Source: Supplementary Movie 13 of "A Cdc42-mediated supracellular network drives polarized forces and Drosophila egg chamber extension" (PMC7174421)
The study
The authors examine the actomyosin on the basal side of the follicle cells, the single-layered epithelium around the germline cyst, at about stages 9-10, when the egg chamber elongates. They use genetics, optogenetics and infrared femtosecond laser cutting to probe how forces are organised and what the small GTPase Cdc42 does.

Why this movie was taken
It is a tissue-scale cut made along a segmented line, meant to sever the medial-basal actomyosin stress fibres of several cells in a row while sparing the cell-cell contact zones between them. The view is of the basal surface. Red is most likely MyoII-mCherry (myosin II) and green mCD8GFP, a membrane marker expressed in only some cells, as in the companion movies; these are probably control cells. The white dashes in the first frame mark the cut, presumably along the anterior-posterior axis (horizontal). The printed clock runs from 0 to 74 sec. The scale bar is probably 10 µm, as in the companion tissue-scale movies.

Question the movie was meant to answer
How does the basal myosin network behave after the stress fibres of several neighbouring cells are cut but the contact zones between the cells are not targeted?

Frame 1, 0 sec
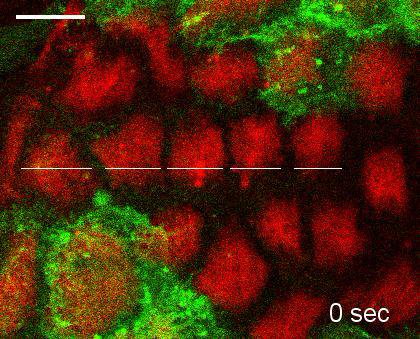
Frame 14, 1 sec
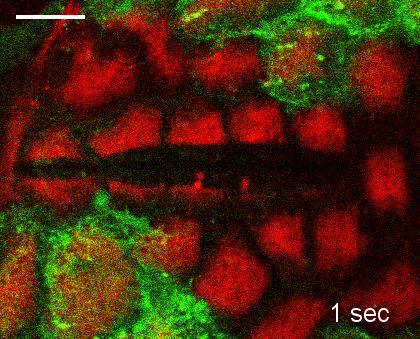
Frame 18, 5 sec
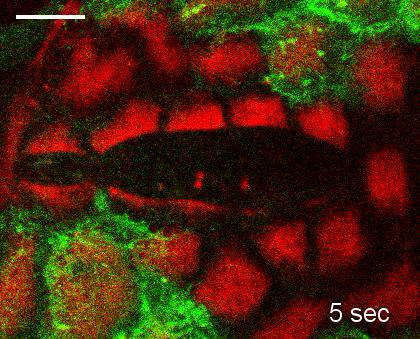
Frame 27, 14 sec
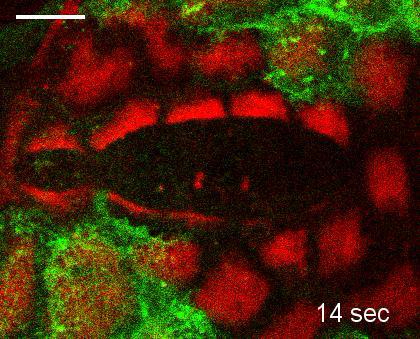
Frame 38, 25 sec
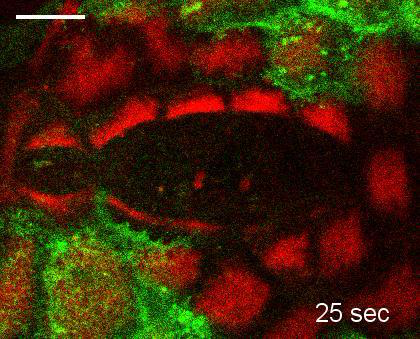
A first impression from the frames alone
A pre-existing protrusion in a spared contact zone is held at a fixed point, stretches, then parts about 25 s after the cut and leaves its tip behind. Frames: the mCD8GFP-marked knob lies in this contact zone before the cut. The opening stays pinched there. The knob's neck lengthens as its cell retreats, then both sides spring back at about 26-27 s, the two openings merge, and the tip stays exactly in place. Creep afterwards is about twice as fast as just before. Established: follicle cells extend basal protrusions at these stages, and adhesions can fail over time under constant load. Inference: this is a natural creep-rupture test of one basal link, with load shared between a cell-cell contact and a matrix anchor. Against it: sub-ablation laser damage next to the dash could have weakened the site, and most partner membranes are unlabelled.

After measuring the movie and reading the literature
Stretched cell protrusion snaps, leaving its tip behind
In one movie of a laser cut in the fly egg chamber's outer cell layer, a neighbouring cell's small protrusion stayed fixed at its tip and stretched for about 25 seconds, then parted within a second as both sides of the wound sprang back; what was carrying the load was not tested.

Follicle cells pull on one another across their basal surfaces, and the source paper argues that thin protrusions help tie neighbouring contractile networks together. Its segmented-cut movie is summarised as one large opening. Frame by frame, that opening forms in two steps. This is one event, at one of four spared contacts, in the only segmented-cut movie.

Before the cut, a green knob from an uncut labelled cell sits where the contact between the first two cut cells meets that cell. Afterwards the opening stays narrow here, 41-46 px against 90-100 px in the next cell, though little narrower than inside the end cell. The labelled cell retreats, the knob's outer edge moves about 1 px, and a neck forms. Between 25 and 26 s the neck falls to background. In that frame both edges of the opening jump, by 12-15 px at the contact and 3 px at its left, with mostly 1 px or less one frame earlier. Distant tissue does not jump. The tip then stays within about 1 px for 48 s. Creep afterwards is 1.6-1.8 times faster at four edges, for 10-15 s.

The mechanism is not tested. Something at this contact failed after a delay, and the jump is centred there. But the tip did not react when either side let go, so it was probably pinned to a support of its own, and a pinned tip cannot pass force across the opening. Hence the protrusion is unlikely to have been the sole link. Uncut contact cortex, or a fast cascade of attachments, fits better; no bridge is visible in either channel.

One test went against a clean creep-rupture reading. Signal fell at the cut row just beyond a dash end and inside the spared gap, so the laser may have weakened the contact and set the delay. Gap width is a second confound: this gap is 13 px against 6 and 7, although the other 13 px gap opened at once. The matrix anchor is also only inferred: two debris spots in the opening barely move, a third drifts about 5 px.

None of four other movies shows such a step, but none repeats the experiment. The nearest known result is the paper's own Fig. 7i and Movie 14: a filopodium stretched by a cut and later released, its tip travelling with the neighbour. Text, Supplementary Fig. 11 and review passages read do not mention the Movie 13 event. Time-dependent junction failure is known in monolayers, as is membrane left on a substrate (abstracts).

What remains is a well-resolved single case and a caution: in this movie the single opening was not immediate.

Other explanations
1. Creep rupture of the protrusion as the single load-bearing link (the reader's version), about 15%. For: jump centred at x=90-95, beside the knob at x=100; neck thinning; same-second parting. Against: the opposite edge released equally although the tip stayed pinned.

2. Laser damage set or shortened the failure time, about 45%, compatible with the best explanation. For: darkening beyond a dash end and inside gap 1; knob only 4 µm from the line. Against: some darkening may be recoil; damage alone does not explain the fixed tip.

3. Spared-gap width sets where opening is retarded, about 40% as a contributor. Gaps are 13, 6, 7 and 13 px. For: the pinch is at a 13 px gap. Against it alone: the other 13 px gap opened to 71 px in the first frame, though its lower cells hold little myosin, so it is a weak control.

4. End-cell effect: openings narrow toward their ends. Explains much of the small opening in cell 1, not the step.

5. Neck only left the focal plane, about 5%: both edges jump in plane at that frame and distant tissue does not.

6. Laser scar mistaken for the tip: excluded; the knob predates the cut and is off the line.

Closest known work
Nearest, opened: PMC7174421 (the source paper), Fig. 7i and Movie 14. Same: a protrusion anchored at its tip, stretched after a cut, later released. Left as new: one case in which the tip is fixed in the field rather than following the neighbour, the neck parts in 1 s, the tip is left behind, and both edges of the opening spring at once.

PMC7961075 (review, opened by keyword): restates filopodia as mechanical anchors and the single opening; asks how they interact with cell-matrix adhesion. No delayed failure in passages read.

PMC7263567 (opened by keyword): integrins in follicle cells; whip-like structures at tricellular junctions with βPS at their ends. Makes a matrix-held protrusion at a vertex plausible, but these are described in migrating cells; bond ablations followed for 15 s.

PMC11525174 (opened by keyword): rupture of MDCK monolayers; bond kinetics give a finite, load-dependent separation time. Same principle, not a single basal link in vivo.

PMC9786993, PMC11473597 (abstracts only): migrating cells leave retraction fibres and migrasomes behind.

PMC4759631, PMC5399299 (abstracts only): basal myosin oscillations and adhesion in follicle cells; nothing on this in the abstracts.

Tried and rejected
Focus or stage jump: far regions still at the event. Bleaching: too small. Residual visible tether: none. Visible bridge: the weak green excess at x=75-85 persists after failure, so it is not the bridge. Dorsal-first or ventral-first failure: not resolved at 1 s. Steps in movies 8, 11, 12, 14: none attributable to tissue. Movie 14 shows slow retraction, no snap; its static bright line could be a laser scar and was not used. Claim that everything inside the opening is static: rejected, one spot drifts about 5 px. Claim that the gap was unharmed by the laser: not supported. Lower-edge tracks bot2b and c3 jumped to other structures and were dropped.

